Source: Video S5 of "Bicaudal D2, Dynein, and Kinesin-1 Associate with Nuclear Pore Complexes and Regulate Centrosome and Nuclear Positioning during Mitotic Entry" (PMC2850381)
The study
The authors work with cultured human cells and ask how microtubule motors and their adaptor proteins affect the positions of the nucleus and the centrosomes as cells prepare to divide. They remove individual proteins with siRNA and film living cells.

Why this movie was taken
It shows cells depleted of the motor dynein; a separate movie shows control cells. U2OS cells stably expressing mCherry-α-tubulin (labels microtubules; shown in grey, single panel) were transfected with an siRNA against dynein heavy chain (DHC#1) and imaged 2.5 days later. Widefield fluorescence, 40× objective, one time point every 3 min for 2 h 30 min (50 frames). Z-stacks were taken with 2 µm steps; how they were combined for this movie is not stated. The authors take the entry of mCherry-α-tubulin into the nucleus as the sign of nuclear envelope breakdown. No clock or scale bar is printed, and no cell is marked.

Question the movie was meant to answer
In cells lacking dynein, where are the nucleus and the centrosomes relative to each other, and to the cell, up to the time of nuclear envelope breakdown?

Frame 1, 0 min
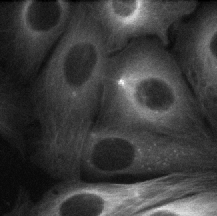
The centrosomes of the central cell are already focusing many microtubules while its nuclear envelope is still closed, so this cell is probably in late G2 or prophase. Centrosomes nucleate microtubules, along which dynein moves toward the minus ends near the centrosome and most kinesins move toward the plus ends. In other work, dynein anchored on the nuclear envelope before mitosis reels the nucleus and centrosomes together, while the kinesin Eg5 helps push the duplicated centrosomes apart; dynein at the cell cortex can also pull on the array. Depleting dynein heavy chain tests which positions fail without this motor and what the remaining forces, kinesins included, then do.

In this cell mCherry-α-tubulin is excluded from the nucleus, showing an intact barrier. The centrosomes form one compact, lumpy focus, perhaps an unseparated pair. They lie clear of the envelope by nearly half a nuclear diameter, toward one side of the cell, whereas the nucleus sits nearer the middle. That gap fits weakened tethering, but one frame without a control cannot prove it, nor how complete the depletion is. The neighbours look interphase, with tubulin-free nuclei, diffuse or fibrous microtubule arrays and, at most, faint foci.

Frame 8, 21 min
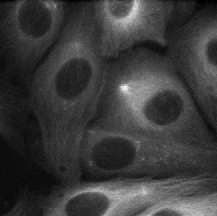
The nucleus is being driven away from the centrosomes, so the separation is growing rather than being corrected. It moves steadily by about half its diameter toward the opposite side of the cell, while the centrosomal focus shifts less than half as far, widening the gap from about half to three-quarters of a nuclear diameter. The nucleus of the cell below hardly moves, so this is not stage drift. The nuclear long axis swings steadily in one direction through about 120°, which points to rotation more than reshaping.

The elongated neighbour begins the same separation from almost nothing: its faint focus lies close to the envelope at 6 min (a gap near a tenth of a nuclear diameter) and about a third of a diameter away by 21 min, as its nucleus moves off. Beyond it, the neighbour at the field edge has two small foci still beside its nucleus, probably its centrosomes.

Active displacement fits better than passive loss of a tether. In other work, kinesin-1 opposes dynein at the nuclear envelope, and removing kinesin-1 as well cancels the effect of dynein depletion on centrosome positioning in U2OS cells [PMC7262599]. Kinesin-1 is therefore a likely driver here, but microtubules pushing on the envelope or actin-driven movement could contribute.

Tubulin remains excluded, so the envelope is still closed. The central cell's centrosomes still form one compact focus.

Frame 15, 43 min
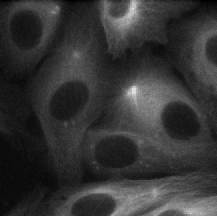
The nucleus and centrosomes are trading places in the central cell: the nucleus is carried toward the margin while the centrosomes drift toward the middle. The nucleus travels about another half diameter, with the centrosomes moving roughly half as far. From 21 to 34 min the two advance almost together and the gap holds near three-quarters of a nuclear diameter; then the nucleus speeds up and the gap reaches about nine-tenths by 43 min. The nucleus rotates further until about 34 min and then holds its orientation.

The elongated cell's nucleus keeps moving away from its fainter focus, doubling the gap from a third to two-thirds of a nuclear diameter. In the cell beyond it, two foci that flanked the nucleus at 21 min come close together by 34 min and part again by 43 min, while the nucleus moves off: the nearer focus goes from touching the envelope to about 0.4 of a diameter away. These are probably its centrosomes, so this cell may also be in G2. Both neighbours still have spread-out microtubules and unrounded bodies, so the outward force probably does not need late prophase. Kinesin-driven movement unopposed by dynein fits, although pushing microtubules or cell movement could contribute.

From about 37 min the central cell's focus broadens, and by 43 min a weaker second maximum lies beside the first, perhaps a centrosome pair starting to part. Tubulin remains excluded from the nucleus, so the envelope is intact.

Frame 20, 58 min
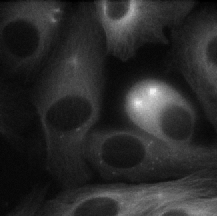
The central cell has clearly entered mitosis: its centrosomes split and it rounds up, with nucleus and centrosomes still apart. The broadened focus resolves clearly into two poles by 49 to 52 min, favouring the earlier reading of a parting pair. They reach about 0.65 nuclear diameter apart by 55 min, roughly across the line to the nucleus. Separation therefore needs no contact with the envelope here; Eg5 sliding antiparallel microtubules probably drives it. The long aster fibres give way to compact foci, as expected if mitotic kinases shorten microtubules.

The nucleus moves outward until about 52 min, when the gap peaks near 1.1 diameters. Rounding then draws the cell in, and the gap falls to about 0.75. This looks like whole-cell contraction rather than recapture, since the nucleus stays at the opposite margin. The nuclear interior brightens at 58 min but remains sharply bounded; haze from the thicker cell could explain this, so envelope breakdown is not established.

The second cell, beyond the elongated one, is parting its centrosomes too. Its two foci, resolved since 43 min, move from under 0.2 to about 0.3 nuclear diameter apart near the cell edge, while its nucleus moves away until the nearer focus lies half a diameter from the envelope. In the elongated neighbour, the nucleus keeps moving away from its single focus until about 55 min, then holds at nearly nine-tenths of a diameter.

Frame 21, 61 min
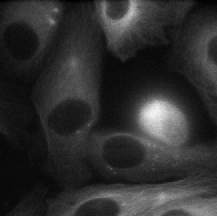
The nuclear envelope has very probably broken down between 58 and 61 min, with the nucleus still at the opposite side of the cell from the centrosomes. mCherry-α-tubulin floods the nuclear region, and the sharp nuclear rim disappears within one 3-min interval. Haze from the rounding cell adds some signal but would hardly erase the rim so abruptly. The site stays dimmer than the cytoplasm, probably because tubulin has not fully equilibrated and chromosomes take up space.

Mitotic kinases phosphorylating lamins and nucleoporins probably trigger this. In other work, dynein on the envelope helps tear it; here breakdown proceeds without the centrosomes reaching the nucleus, although some dynein may remain.

The cell also keeps rounding, retracting mostly from its centrosomal side, which probably shortens the gap without recapture. The two poles blur into one bright region on that side, most likely because the taller cell lifts them out of focus, so their spacing and any spindle assembly cannot be read.

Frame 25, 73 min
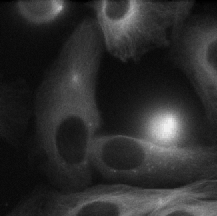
The central cell finishes rounding, and tubulin appears to mix through the former nuclear space. The dimmer zone shrinks by 64 min and is gone by 67 min, supporting envelope breakdown, though overlying cytoplasm in the taller cell also adds signal. An off-centre bright band at 73 min may be early spindle microtubules, but its poles are unresolved.

The second cell, beyond the elongated one, now rounds up with the same defect. Its two centrosomes, already parting since 43 min, separate faster and brighten at 61 to 67 min, reaching half a nuclear diameter apart. Both lie on one side of a tubulin-free nucleus, the nearer about half a diameter from the envelope and the farther nearly nine-tenths. By 70 min the cell has abruptly rounded, carrying the nucleus closer while the poles stay at the margin. Loss of adhesion and cortical contraction probably do this, rather than recapture. The nuclear area is still clearly darker at 70 min and only partly so at 73 min, so tubulin may be starting to enter, though rounding haze could also add signal.

In the elongated neighbour, nucleus and focus advance together. The nucleus rotates upright while the focus-to-envelope gap stays near one diameter, so separation has plateaued.

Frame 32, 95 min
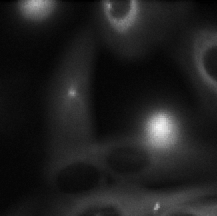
The elongated interphase cell resumes driving its nucleus away from its centrosomal focus, so the plateau I described was only a pause. From 73 to 86 min the nucleus moves quickly toward the far end of the cell, then slows. The focus follows less than half as far, nearly doubling the gap to almost two nuclear diameters, while the nucleus swings from upright to crosswise. The adjacent nucleus moves little, ruling out stage drift. Unopposed kinesin-1 remains a plausible driver.

After 80 min the neighbours' fibres vanish together as compact foci sharpen; this is a focal shift, not microtubule loss. One focus, in the cell above, lies beside its nucleus, so separation is not universal.

The second mitotic cell's dark nuclear area fills by 77 min, suggesting envelope breakdown soon after its centrosomes were at the margin, though rounding haze contributes. The first stays rounded and undivided about 35 min after breakdown; shifting bright spots do not resolve a spindle or establish a delay.

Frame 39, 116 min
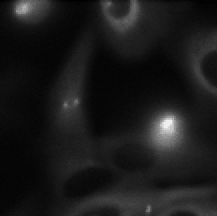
The elongated cell begins separating its centrosomes while they remain far from its nucleus, so it is probably in late G2 or early prophase rather than the interphase I assigned it. Its single focus becomes lopsided at 98 to 101 min and resolves into two by 104 to 110 min. The pair reaches about a quarter of a nuclear length apart by 116 min, roughly crosswise to the line toward the nucleus. This resembles the first cell and again indicates that splitting needs no contact with the envelope. Linker loss and Eg5 sliding are likely causes.

The pair drifts modestly nucleusward while the nucleus slides sideways and tilts. The gap shrinks only slightly, so this is not recapture. Tubulin remains excluded from the nucleus.

The first mitotic cell is still round and undivided about 55 min after envelope breakdown. Its bright tubulin condenses into an oblique, then compact off-centre mass, probably spindle microtubules, but poles are unresolved. In the study's separate control movie, a U2OS cell goes from envelope breakdown to anaphase in about 15 to 20 min, so this cell is slow by comparison. Weakened dynein is a plausible cause, but one control cell cannot prove it.

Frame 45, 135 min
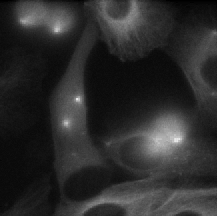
Both rounded mitotic cells now divide, so separated centrosomes at envelope breakdown did not prevent either from starting anaphase and furrowing. The first elongates obliquely at 119 to 122 min, pinches by 126 min and forms two rounded lobes by 132 min, each with a bright tubulin focus, probably a spindle pole or remaining spindle microtubules. The second elongates by 119 min and pinches into two by 122 to 126 min. A working bipolar spindle probably formed despite the poor start, perhaps helped by residual dynein. The first cell took about an hour from breakdown to anaphase-like elongation and the second about 40 min, against 15 to 20 min in the one cell of the control U2OS movie. Mitosis is therefore probably delayed but not arrested; spindle assembly from misplaced poles, or dynein's other mitotic roles, could cost the time.

In the elongated cell, the centrosomes part to just over half a nuclear length, and their axis swings toward the cell's length. One advances nucleusward while the other barely moves, so the narrower gap reflects separation rather than clear recapture. Tubulin still stays out of the nucleus. The neighbours' fibres return abruptly with refocusing at 135 min, supporting the earlier focal-shift reading.

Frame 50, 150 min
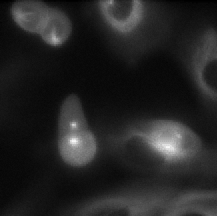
The elongated cell enters mitosis with its nucleus and centrosomes apart, making it the third here to do so. mCherry-α-tubulin is still largely excluded at 138 min, partly fills the nuclear space at 141 min while a faint edge persists, and fills it by 144 min, so the envelope breaks down at about 138 to 141 min. Both centrosomes then lie on one side, the nearer about one nuclear diameter away. As the cell narrows between 135 and 141 min, they swing into single file along its length, and their apparent spacing falls from about 0.7 to 0.4 of a nuclear diameter. The slimming cell body probably crowds them together, though tilting out of the image plane could shorten the distance. The nuclear region ends up brighter than the remaining cytoplasm, probably from thicker rounding and tubulin accumulation.

The gap closes only afterward. The nuclear end retracts abruptly by 144 min, then the opposite tail shortens, bringing the centrosomes along until the nearer lies within or over the rounded body at 150 min. Actomyosin contraction probably does this.

The second cell's daughters remain distinct, with microtubules fanning from their foci past faint tubulin-poor ovals, possibly re-forming nuclei. The first cell's daughters lose their clear boundary: one lobe's focus slides nearly half a nuclear diameter toward the other lobe, which spreads, until they look like one mass. Overlap or furrow regression could explain this, so secure cytokinesis is not shown in that cell.

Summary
Centrosomes organise microtubules along which dynein and kinesins pull in opposing directions on the nucleus. With dynein depleted, nuclei moved away from centrosomes in three cells, probably carried by kinesin-1. In the central cell, the gap grew from about half a nuclear diameter at 0 min to about 1.1 at 52 min, as the nucleus left the middle of the cell for the margin and the centrosomes drifted inward. Its centrosomes clearly split at 49 to 52 min, its envelope very probably broke down between 58 and 61 min, and rounding drew the cell together. A second cell's centrosomes began beside the nucleus (21 min), parted from 43 min, and lay half to nine-tenths of a diameter away by 67 min; its envelope broke down at about 73 to 77 min. The elongated cell's gap grew from a tenth of a diameter at 6 min to nearly two by 95 min, before its centrosomes clearly split from about 104 min; breakdown came at 138 to 141 min. Only afterwards did its retracting tail bring the centrosomes toward the nuclear region. The first two cells began dividing at 119 to 126 min, about 60 and 40 min after breakdown, so functional bipolar spindles probably formed late, although no spindle was clearly resolved.

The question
Largely answered for position. Up to envelope breakdown, nucleus and centrosomes lie apart, with both centrosomes on one side of the nucleus. In the central cell, the nucleus sits near one margin and the centrosomes nearer the cell middle (43 to 52 min). In the elongated cell, the nucleus occupies one end, while the centrosomes lie far back toward the middle (116 to 141 min). The second cell's centrosomes sit at its edge, but its outline is partly cropped. In the separate control U2OS movie, the centrosomes of one cell instead sit against opposite sides of its nucleus just before breakdown, and anaphase follows in 15 to 20 min. A dynein-depleted HeLa cell in another of the study's movies, made with a second siRNA, repeats the one-sided, detached arrangement, which argues against an off-target effect. The cause of the movement is not shown here: depletion is not measured and one neighbour's focus stayed beside its nucleus. In other work, removing kinesin-1 as well cancels the effect of dynein depletion on centrosome positioning in U2OS cells [PMC7262599].

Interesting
1. Centrosomes separate without touching the nucleus (49 to 55, 43 to 67 and 104 to 135 min). The envelope may be dispensable as a platform for splitting. The observation is sure in two cells and likely in the third; the mechanism is a guess. An Eg5 inhibitor added to depleted cells would test sliding.

2. Rounding concentrates around the nucleus, not the centrosomes: the central cell retracts mainly from its centrosomal side, and at 150 min the elongated cell has a round nuclear body with a centrosomal tail. A dynein-depleted HeLa cell in another of the study's movies collapses the same way. Ect2 leaves the nucleus about 6 min before breakdown and drives rounding in HeLa cells [PMC3763371], so it might promote contraction near the nucleus, or the nucleus might simply mark the thickest region. The shape is sure, the cause speculative. RhoA activity reporters and Ect2 depletion would help.

3. The first cell pinches into two by 132 min, yet looks like one mass at 150 min, with one lobe's focus moving toward the other lobe. This could be furrow regression linked to poor spindle geometry or dynein loss, or just overlapping daughters. Confidence is low. Membrane and chromatin markers, longer confocal filming and siRNA-resistant dynein rescue would decide.

